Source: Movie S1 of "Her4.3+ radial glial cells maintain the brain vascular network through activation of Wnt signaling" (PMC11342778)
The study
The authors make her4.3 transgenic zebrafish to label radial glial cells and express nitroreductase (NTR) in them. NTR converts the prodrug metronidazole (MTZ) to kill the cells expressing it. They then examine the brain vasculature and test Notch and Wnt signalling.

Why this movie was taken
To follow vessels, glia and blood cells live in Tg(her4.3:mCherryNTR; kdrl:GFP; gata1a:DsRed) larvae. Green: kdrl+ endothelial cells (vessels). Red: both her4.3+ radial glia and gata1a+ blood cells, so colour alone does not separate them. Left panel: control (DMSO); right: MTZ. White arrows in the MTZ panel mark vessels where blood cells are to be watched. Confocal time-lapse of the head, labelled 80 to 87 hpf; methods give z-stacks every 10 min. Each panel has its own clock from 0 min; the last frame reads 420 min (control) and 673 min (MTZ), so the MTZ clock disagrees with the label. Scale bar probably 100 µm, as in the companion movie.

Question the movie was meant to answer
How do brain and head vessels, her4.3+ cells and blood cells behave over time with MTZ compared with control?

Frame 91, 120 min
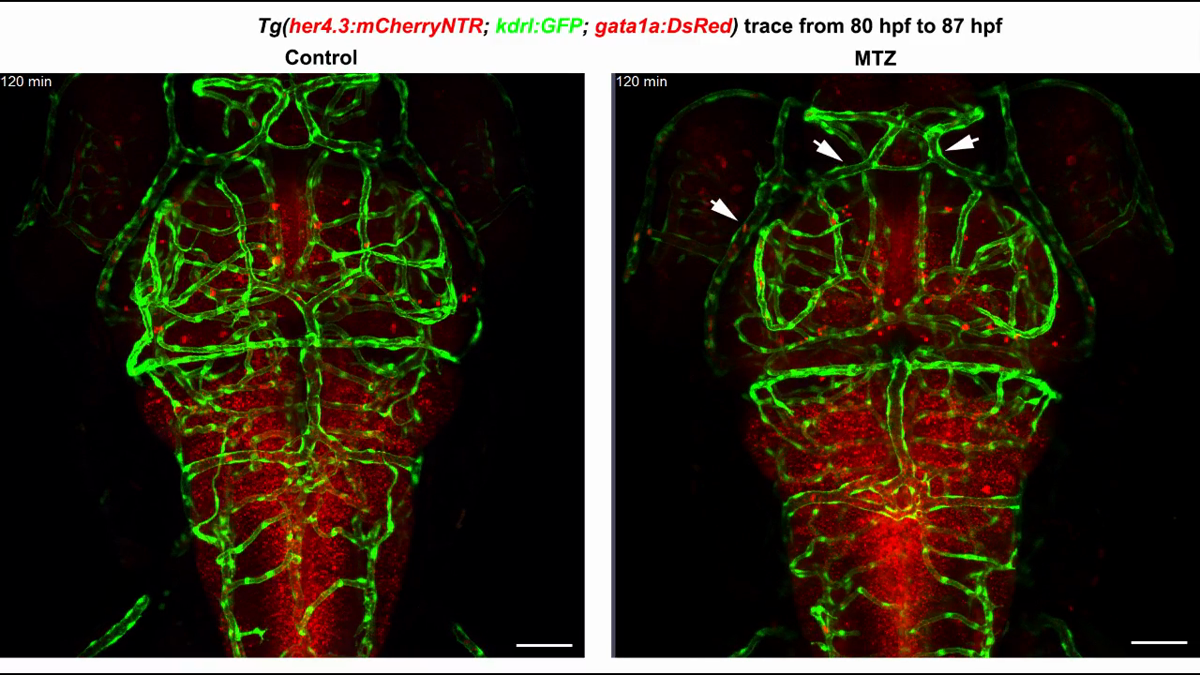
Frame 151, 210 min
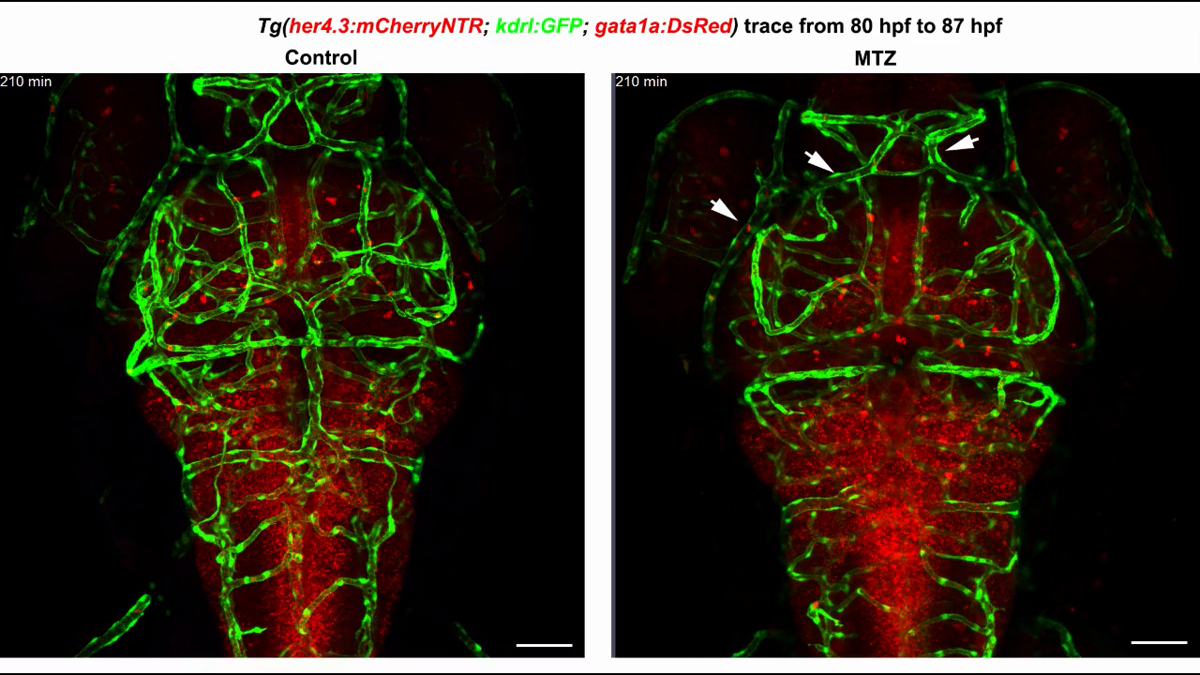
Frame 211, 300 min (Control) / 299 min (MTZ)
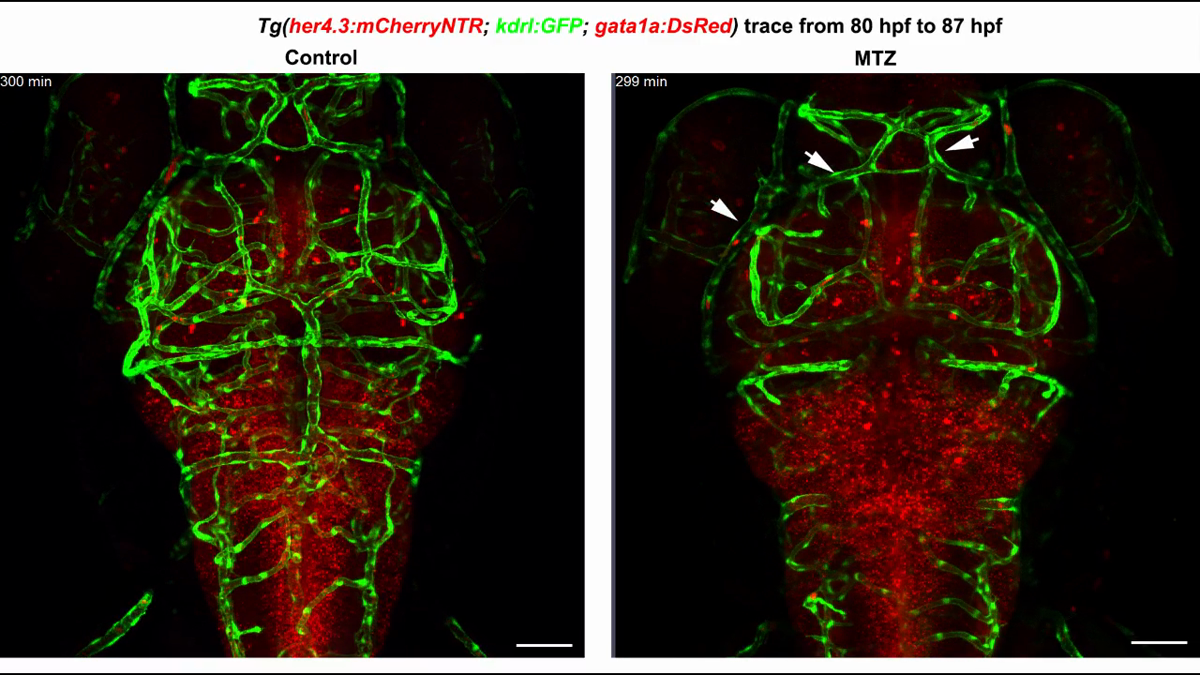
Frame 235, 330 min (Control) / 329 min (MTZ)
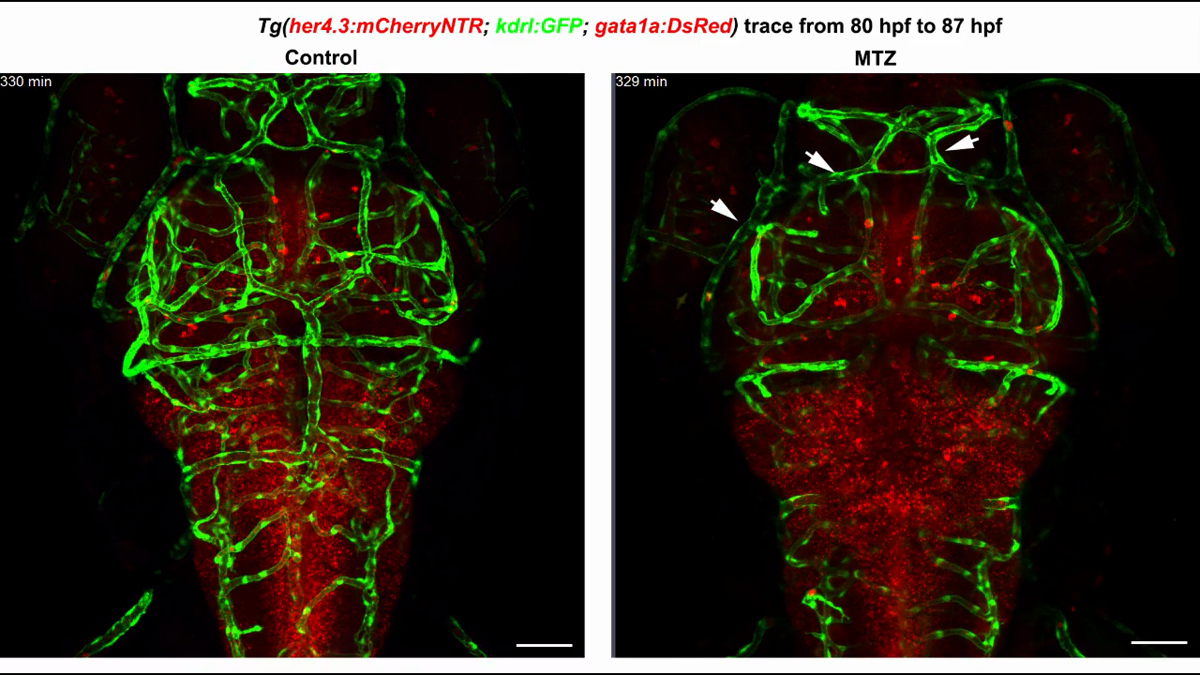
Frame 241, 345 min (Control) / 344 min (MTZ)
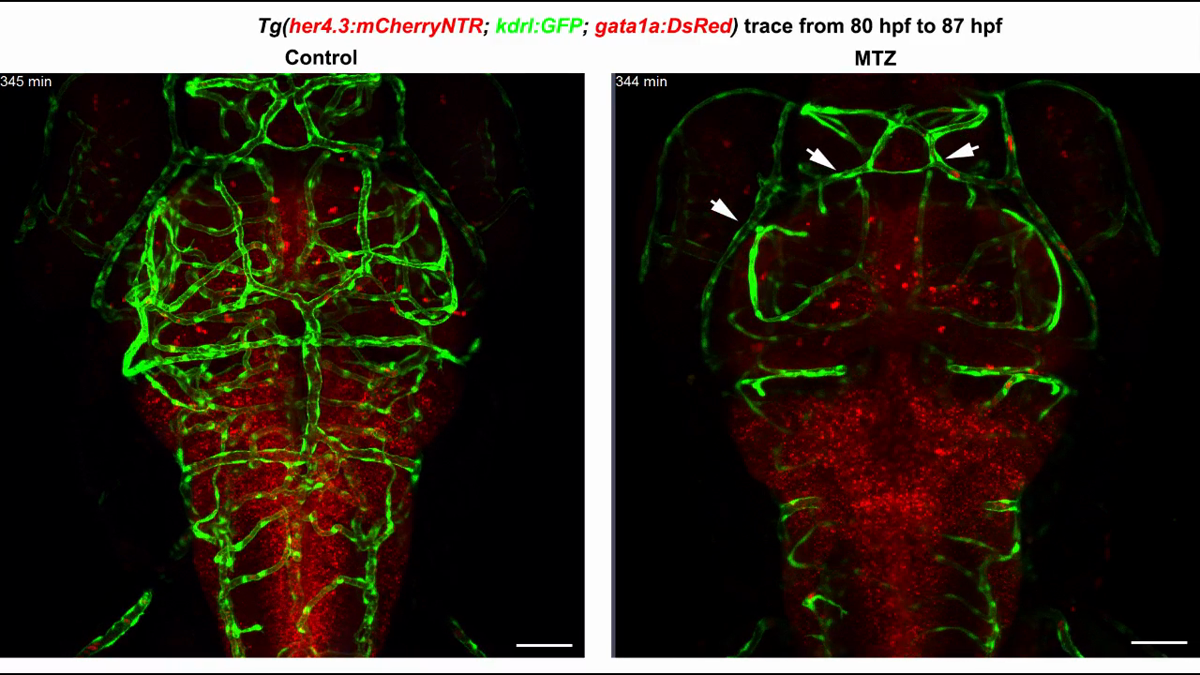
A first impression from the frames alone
Brain vessels disappear from the dorsal crest outward while head vessels outside the brain persist. Seen: the midbrain vein junction is lost at 105-120 min, the hindbrain midline vein by about 210 min, then medial tectal and hindbrain vessels by about 390 min. Vessels of the forebrain margin and eyes stay, blood cells keep changing places in them, and the control keeps its network. Inference: brain endothelium may lose local glial support (Notch, WNT7 or other signals). Against this, the first vessels lost are dorsal surface veins rather than the vessels most enclosed by glia, and their lumens stay wide up to the ends. That order suits tissue leaving the top of the stack. The pattern is clear but the cause is not.

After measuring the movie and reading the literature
Top brain veins leave view; deep ones dim
After glial cells are killed in zebrafish larvae, the brain's top veins appear to vanish first but have most likely just left the imaged volume as the brain swells, while most deeper vessels dim within a single frame in both treated larvae filmed, for a reason the movies cannot settle.

What could not be tested comes first: there are no z-stacks, no bright-field time-lapse, no death stain and no movie of NTR-negative larvae given MTZ. Depth, clouding and cell death are inferred. The sample is two MTZ larvae and one control.

The described sequence is real. In Movie S1 the midbrain vein junction goes first (0.19 of its starting area by frame 105), then the hindbrain midline vein (0.05 by frame 145), then the remaining tectal vessels (0.01 by frame 275); forebrain vessels stay and the control is flat. Loss moves outward and symmetrically.

It has two phases. The first is a cut: large dorsal veins stay bright up to an end that falls off within about 8 px. Meanwhile the lateral vein ends move apart by up to 52 px, against 12 px in the control, and the eyes also move apart, so the head widens; depth drift alone would not do this. In Movie S2 the transverse vein's midline gap narrows from 166 to 93 px before the deep vessels dim: a missing segment returns. In five of five live whole-brain MTZ still panels the dorsal veins lost first in the movie are present and deep vessels are missing. The movie's order should not be read as the order of vessel death; most likely the brain roof left the stack, through swelling, drift or both.

The second phase is abrupt. In one step, 31 of 41 deep tiles in S1 and 33 of 43 in S2 fell below 0.7, against 0 of 10 and 3 of 19 superficial tiles and 0 of 102 in the control. Red falls in the same step in three of four regions, but hardly in the S1 hindbrain. In S2 the brain widens by 28 px, about 30 µm, in the next 50 min; in S1 widening is gradual and shows no clear jump. Sudden clouding with swelling fits the abruptness, and Fig 2B shows a dark brain. Against it, reporter cells remain visible in MTZ brains (Fig 4B), and Wnt inhibition removes deep vessels in brains that are clearly not clouded (Figs 4E, 6F/G). Real endothelial loss is therefore well supported as the end state, and clouding is only slightly preferred as the cause of the step.

The paper reports deep vessel loss and surviving head vessels; I found no order, swelling, clipping or step in what I read. The nearest other paper opened, PMC8276133, concerns impaired vessel growth, not sudden collapse. Score: a stack artefact on top of a reported result, with one lead worth testing. Timing is nominal because the S1 clock disagrees with its label and the stated interval.

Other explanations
1. Endothelial loss from lost glial/Wnt support. As the cause of the dorsal-first order: about 5%, because the veins lost first are those kept in 5 of 5 MTZ still panels. As the main cause of deep fading: about 40%; supported by stills, TUNEL (text/legend), Wnt inhibition and rescue; its weakness is a single-step drop at 31 of 41 and 33 of 43 deep tiles.
2. Whole-fish z-drift without swelling. For: y shifts of 6-13 px in S1 and up to 34 px in S2; the S2 gap narrows without swelling. Against as sole cause: drift does not separate structures in-plane. About 30% as the larger part of A.
3. Depth jump or acquisition change producing the step. For: it is abrupt, and the S2 tectum patch shifts 7 px in that step. Against: superficial tiles spared; the midline gap widens only slightly (S1 52+58 to 53+60; S2 42+51 to 45+62), whereas a downward move should narrow it and an upward one should spare deeper vessels; found in two recordings. About 15%.
4. Bleaching: under 2%, superficial vessels keep brightness.
5. Frozen frames: the control panel is frozen after frame 301, so it gives no control for later times; the MTZ panel keeps changing.

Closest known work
PMC11342778 (source; opened, passages): same larvae; reports deep vessel loss and persistence of cranial vessels. Left as new: the movie's dorsal-first order is contradicted by its own stills, and the one-step deep dimming with swelling.
PMC8276133 (nearest other paper; opened, passages): gfap+ glia ablation by NTR/MTZ impairs zebrafish brain vessel growth through lower Vegf, with microbleeds; different driver and stage, end-point images, no time course of collapse in the passages read.
Abstract or opening only, not opened: PMC5123865 (radial glia ablation, excess sprouting around the spinal cord); PMC3430631 (light-scattering change in hypoxic spreading depression in slices, a possible analogue of the step); PMC4456509 (Gpr124/Reck/Wnt7 in zebrafish brain angiogenesis, formation not collapse).

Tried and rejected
'All deep vessels dim at once' was narrowed: 4 of 41 (S1) and 5 of 43 (S2) deep tiles were spared, and in S2 5 of 43 had an earlier step below 0.7. The first tile count mixed in superficial veins and the drawn dashed box; a check masks the overlay and splits the groups by location, a split I chose by eye. S2 tile ratios may be partly lowered by the 7 px shift in that step, but the region mean, which does not depend on alignment, also falls from 29 to 8. Reappearing tectal branches in S1 (0.9 to 4.1, 41 before) align with the old course at 0.51-0.66, but the null was not offset-optimised, so suggestive only. Red drop is not uniform: S1 hindbrain almost none. S1 swelling is gradual and so does not by itself mark the step. Fixed-row width of the outer vessel and the eye step ratio were unreliable and dropped. Blood-flow arrest before the step was not measured: red marks both glia and blood.

